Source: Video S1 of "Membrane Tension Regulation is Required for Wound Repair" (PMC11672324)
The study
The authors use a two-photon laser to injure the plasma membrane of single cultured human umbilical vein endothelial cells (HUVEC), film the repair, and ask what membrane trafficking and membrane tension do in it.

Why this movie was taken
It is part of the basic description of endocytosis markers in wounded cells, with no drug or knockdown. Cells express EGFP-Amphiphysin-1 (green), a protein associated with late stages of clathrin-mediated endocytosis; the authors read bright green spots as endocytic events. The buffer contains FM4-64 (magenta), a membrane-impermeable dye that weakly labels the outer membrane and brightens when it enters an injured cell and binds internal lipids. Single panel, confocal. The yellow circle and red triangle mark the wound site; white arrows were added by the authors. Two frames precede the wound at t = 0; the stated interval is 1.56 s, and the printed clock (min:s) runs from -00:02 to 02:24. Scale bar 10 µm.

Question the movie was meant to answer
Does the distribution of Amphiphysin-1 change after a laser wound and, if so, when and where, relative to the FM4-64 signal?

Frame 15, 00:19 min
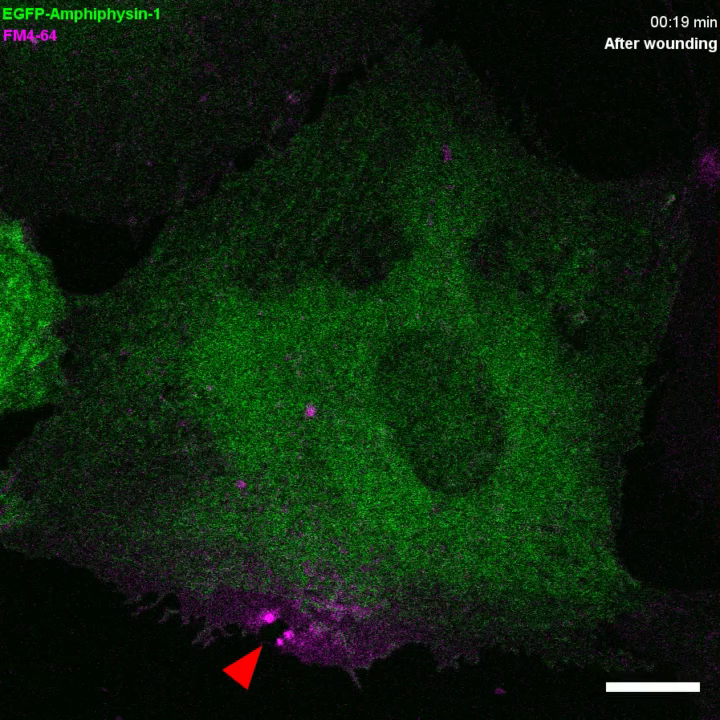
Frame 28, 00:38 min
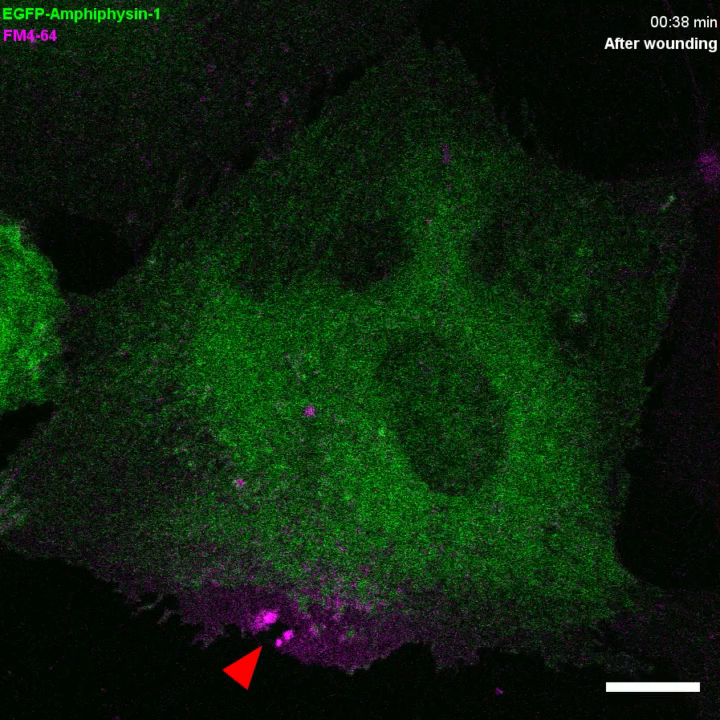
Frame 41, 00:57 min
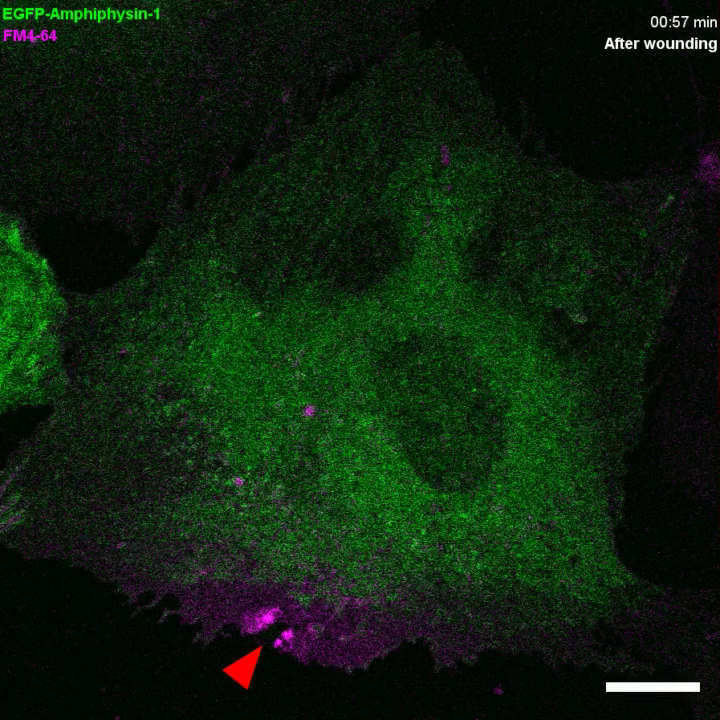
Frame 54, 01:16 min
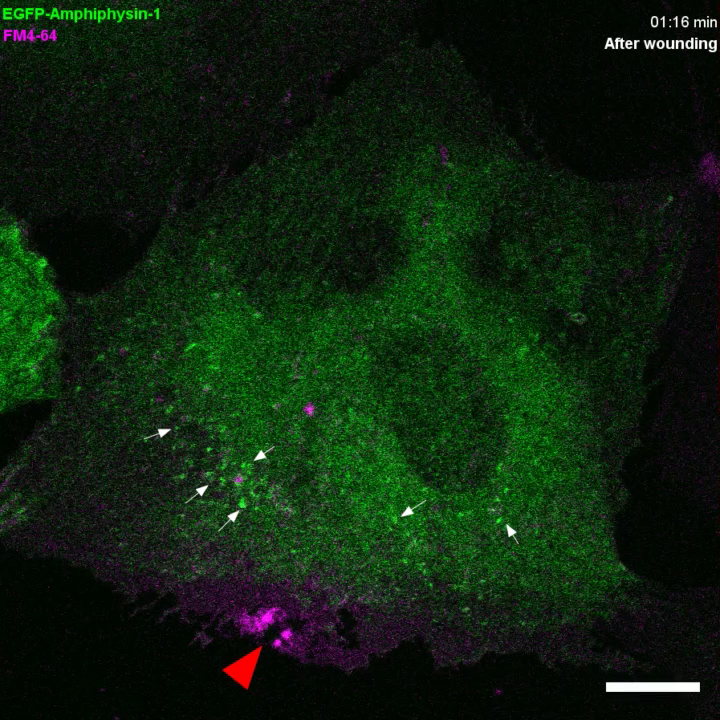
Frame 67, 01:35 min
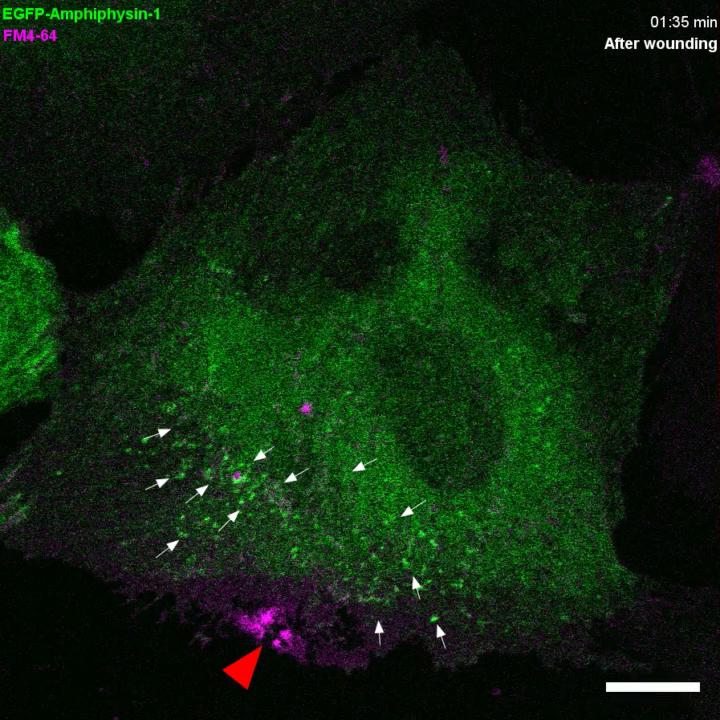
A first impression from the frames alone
The wounded margin never refills with cytosolic Amphiphysin-1, as if the cell had walled it off. Seen: EGFP leaves the margin over the first 20 s and a sharp step forms. The step is still there at 02:24, long after net dye entry has slowed, and FM4-64 shows that membrane remains beyond it. Established: a soluble protein normally crosses a few micrometres of cytoplasm in seconds, so a margin that resealed and stayed open to the cell body should refill. Inference: the top and bottom membranes may have collapsed together, or a dense actin or membrane partition may have formed. The cell may then be closing itself at this inner line and sacrificing the thin margin, rather than only plugging the hole. This goes beyond the usual picture of a local patch at the hole.

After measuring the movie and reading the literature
Wounded cell margin empties and stays empty
After a laser wound, the thin edge of one cell loses its green protein and does not get it back in 2.4 minutes, while a sharp inner border slowly retreats and the membrane outside it breaks up; whether the cell has really sealed itself along that border was not tested.

What is not shown comes first. Nothing in these movies tests whether a membrane closes along the inner line: there is no side view, no inert soluble probe, no bleaching across it, no actin or annexin marker.

What is seen in the main movie (1 cell) is solid. Background-corrected EGFP-Amphiphysin-1 in three margin regions ends at 23-29% of its pre-wound level and none refills, while an unwounded stretch of the same edge ends at 117% and a distant margin at 83%. The border sharpens to about 0.2 um, moves inward by about 3 um, and broadens a little late.

The first reading needs correction. Clearance takes about 20 s only on the left, nearly a minute on the right. On the left FM4-64 is equally bright on both sides of the EGFP step. And the membrane outside does not simply remain: it loses dye and opens holes from about frame 40. That suits a permeabilised remnant better than a stable closed flap.

Other cells give mixed support. All four cells with a green marker lose it near the wound at first. The loss lasts in two: the main cell and the outermost, blebbed strip in S5, where the surface marker remains. Even in S5 a strip further in recovers from 14-15 to 30-35 against 49 before. In S3 the green edge retreats and advances again, which speaks against permanent loss as a rule. In S2 dye-rich material condenses beside the cytoplasm with dim slits between and a bright Dynamin-2 rim later, but green in that zone ends above its pre-wound value alongside red, so lasting loss cannot be measured. S9A shows an outlined dye zone without a green marker.

I favour a remnant left outside a new living edge, at about 0.5. Collapse of top and bottom membranes, and a still leaking margin bounded by retracting cytoplasm, remain open.

The source paper measures the area of its 'wound delineation site' but its model draws a small knot on an intact edge. In the parts I opened there is no account of the lost diffuse signal; Figures 2, 3, 4, 6 and S2 onward were not viewed. The nearest opened paper describes excision and shedding of damaged membrane after resealing, with an actin-dependent route for larger areas. What is left as new is the size and form of the emptied strip, a possible large-scale case of a known kind. If right, dye containment may sometimes mean that a region was cut off, not that the original hole closed.

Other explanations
1) Top and bottom membranes collapse together and exclude cytosol while the strip stays attached (about 0.2). For: membrane with almost no EGFP, flat lamella. Against: holes in the remnant. 2) Wound still leaking: the margin stays washed out and the step is a retracting cytoplasmic gel with no membrane of its own (about 0.15). For: early drop of body EGFP (99 to 81), FM4-64 bright on both sides of the line, front still moving. Against: cytoplasm inside then stays roughly stable (72-84 from frame 30) and margin FM4-64 declines after frame 40. 3) Dense actin or membrane partition with a closed compartment outside (about 0.1). For: sharp step. Against: perforated remnant; no actin marker. 4) Only Amph1 is missing (bound in puncta just inside the line, or degraded) while other cytosol returns (about 0.05). Not excluded, since no second cytosolic marker was filmed; the Dynamin-2 cell shows early loss but its late signal is confounded. 5) Bleaching, focus, display: excluded by control ROIs and frame checks.

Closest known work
Nearest opened: PMC6802926, review: after resealing, cells excise and shed damaged membrane, larger areas by F-actin built up by ANXA2 with S100A11, smaller by ESCRT-III. Same: damaged membrane discarded. Left as new: only the scale and form here, a several-um lamella strip emptied of the EGFP marker beyond a moving step, in 1 cell with partial support in S5. PMC11672324 (source, opened): delineation zone measured, EGFP exclusion not described in parts read. PMC6223217 (opened), review: boundary at the wound in sea urchin eggs; lesions excised by blebbing. PMC7226303 (opened): annexin and ESCRT-III shedding. PMC10161044 (opened): same laboratory, CLEM of HUVEC wounds shows convoluted vesicular membranes at the wound edge. PMC9527316 (opened): FM4-64 restricted to the wound when resealed. All read as passages, not in full. PMC6491720 and PMC13374510: abstracts only.

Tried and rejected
First ROIs partly outside the cell, replaced. Several sigmoid fits failed or overlapped arrows and were dropped. S2 FM-zone EGFP rises late with red and even ends above pre-wound, so it was withdrawn as evidence of lasting loss; S2 is now counted as untestable. A full dark gap in S2 was not found. Bleaching, focus, splicing and saturation rejected. Lowered after the check: favoured account from 0.65 to 0.5, novel case from 0.25 to 0.15, lasting repeat from 2 of 3 to 1 of 3. Seven searches found no paper with this exact pattern, but they see only titles and abstracts.

